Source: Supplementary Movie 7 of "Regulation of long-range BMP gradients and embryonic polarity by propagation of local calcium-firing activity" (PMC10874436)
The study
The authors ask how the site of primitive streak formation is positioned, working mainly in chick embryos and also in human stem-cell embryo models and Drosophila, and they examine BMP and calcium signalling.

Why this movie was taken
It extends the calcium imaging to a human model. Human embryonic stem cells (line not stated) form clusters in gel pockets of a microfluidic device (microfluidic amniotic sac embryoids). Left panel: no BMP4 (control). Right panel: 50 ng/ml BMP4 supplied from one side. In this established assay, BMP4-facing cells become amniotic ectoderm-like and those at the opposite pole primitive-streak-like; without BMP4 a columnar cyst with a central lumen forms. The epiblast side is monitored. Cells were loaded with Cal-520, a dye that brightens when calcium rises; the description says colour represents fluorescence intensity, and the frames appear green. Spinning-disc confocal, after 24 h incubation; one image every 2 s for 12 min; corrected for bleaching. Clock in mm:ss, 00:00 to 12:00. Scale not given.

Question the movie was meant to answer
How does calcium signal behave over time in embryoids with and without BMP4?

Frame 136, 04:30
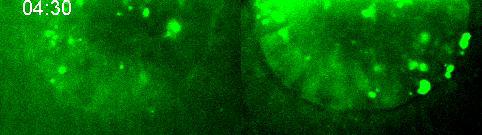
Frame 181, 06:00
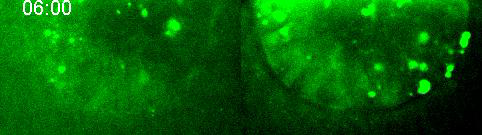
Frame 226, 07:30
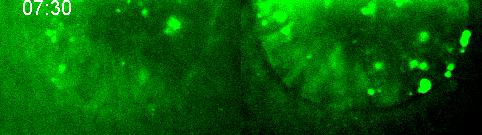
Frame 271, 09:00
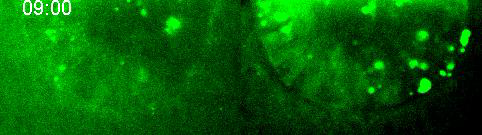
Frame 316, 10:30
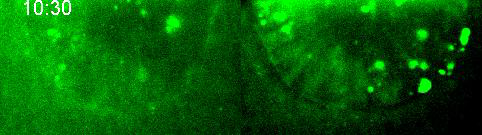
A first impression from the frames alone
Firing appears to step from one cell group to the next along the flank, without a continuous front. The notes' peaks run from the wedge (07:24) to a neighbouring strip (07:50), then to flank patches (08:20, 08:58). At roughly half a minute per step this would be a slow relay, through gap junctions or a secreted messenger, and could carry positional information along the streak-like side. Independent firing that happens to be in order is equally open, because the sequence is seen once and later events do not clearly repeat it.

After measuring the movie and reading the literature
Calcium flashes take turns in a human embryoid
In one human embryo-like structure treated with BMP4, patches of cells flashed with calcium one after another for about two minutes; that sequence was seen once and is not shown to be a relay, while a quicker step between two touching patches followed 3 of 4 firings of the first patch.

What could not be tested comes first: there is one treated embryoid and one bout, no blocker, no z-stack, no membrane label and no scale. Nothing here shows cause, route or positional information.

The transients themselves are real. The wedge peaked at frame 223, the neighbouring strips at 235-236, an upper patch at 251 and the next at 270, as the first reader said. Drift was at most 0.1 pixel and sharpness was stable. In the box measured, the tissue went nearly silent at frame 230 and at 244-246, so there is no visible front at 2 of the 3 named steps; the third lies partly outside the box. A front did cross the wedge group itself. Two patches fired before the reader's list began, and the first strip fired again at frame 258, out of order.

Is it a relay? The reader's sequence, seven merged events, is no more orderly than shuffled positions (step length p 0.51; order along the flank p 0.14). Only 1 of 3 wedge firings was followed by the strip at the right delay, and no order appears outside the bout (p 0.98). Close neighbours show no excess of 16-40 s lags (13 vs 11.1, p 0.29), and the excess at wider range disappears without the bout. On the other side, all nine events from 208 to 270 do trend right to left (p 0.011; 0.04 after scanning windows), as a simulated relay would. A single loose relay is therefore neither shown nor excluded.

A smaller local step recurs: the wedge fired 12-20 s after 3 of 4 apical-patch firings; the fourth, at frame 97, had no wedge firing. The pair was chosen after looking (p 0.019), the third wedge time was read by eye, and weaker wedge bumps near 175 and 185 would change the count. It could be coupling between touching cells or a wave inside one long cell.

The source paper uses the movie only to say that firing occurs with BMP4 and not without, and its figure for this experiment is a schematic. It proposes short gap-junction tracks in chick, where a reviewer raised the random-firing objection. Discontinuous calcium waves are already published in human ES cell colonies, and bursts spreading one or two cells in fly discs. What remains is a new setting for a known behaviour, described in one embryoid.

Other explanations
(1) Slow inter-group relay by gap junctions or a secreted messenger, about 28%. For: 9-event x-order p 0.011, scan p 0.04; wide-lag excess in the bout p<0.001; discontinuous waves exist in hESC colonies. Against: one bout only; 1 of 3 wedge firings followed at the right lag; the strip refires out of order (f258); true-neighbour lags at chance. (2) A wave continuous in 3D leaving and re-entering the plane, about 10%. For: single plane. Against: quiet gaps at f230 and f244-246 in the measured box; no z-data, so open. (3) Optical artefact, about 2%. Against: a check. Separate, not part of these odds: the apical-to-wedge step may be an intracellular wave in one elongated cell rather than two cells; there is no membrane marker or scale, so this is untested.

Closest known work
Nearest: PMC7589565 (opened; shares an author, Fu): intercellular Ca2+ waves in flat hESC colonies after single-cell sonoporation, with discontinuous, non-linear paths, skipped cells and need for cell contact, about 1.2-4.3 um/s. Same: human ES cells, discontinuous cell order. Differs: induced, 2D, no BMP4. What is left as new: spontaneous sequences and a recurring local path in one BMP4-treated 3D embryoid. PMC10874436 (source; opened): short tracks via gap junctions in chick marginal zone; embryoid sequence not analysed. PMC4980486 (opened): fly wing-disc bursts in a few neighbours, spreading 1-2 cell diameters, 44 s, about 0.5 um/s. PMC5317010 (opened): disc spikes in local domains and waves repeating their paths. PMC8601605 (abstract only): spike, transient and wave classes in gap-junction-coupled discs. PMC5547056 (abstract only): the PASE model.

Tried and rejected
Tile cross-correlation: a 26 s peak at 35-50 px, but its null shifted tiles of one cell independently, so it is too lenient. Cluster tests: 6 lag windows on 2 data sets, uncorrected; the short-lag excess without the bout (3-10 frames, 5 vs 1.7, p 0.02) would not survive correction, and clusters can split one cell. Onset-map correlations (rho 0.68, 0.60, 0.43): pixels are spatially correlated, so their p values are not used; episode 3 has a poor plane fit (R2 0.32). Smaller wedge bumps near f175 and f185 are visible in a check but fell below the detector; f185 has no apical firing 3-12 frames before, so the 3 of 3 depends on threshold. Merging 23 events was my judgement, at least two timed by eye. Crowding of 9 events in 70 frames is not unusual (p 0.49). Speed in um/s: no scale. The control panel is foggier and differently scaled, so its lack of firing is weak evidence.

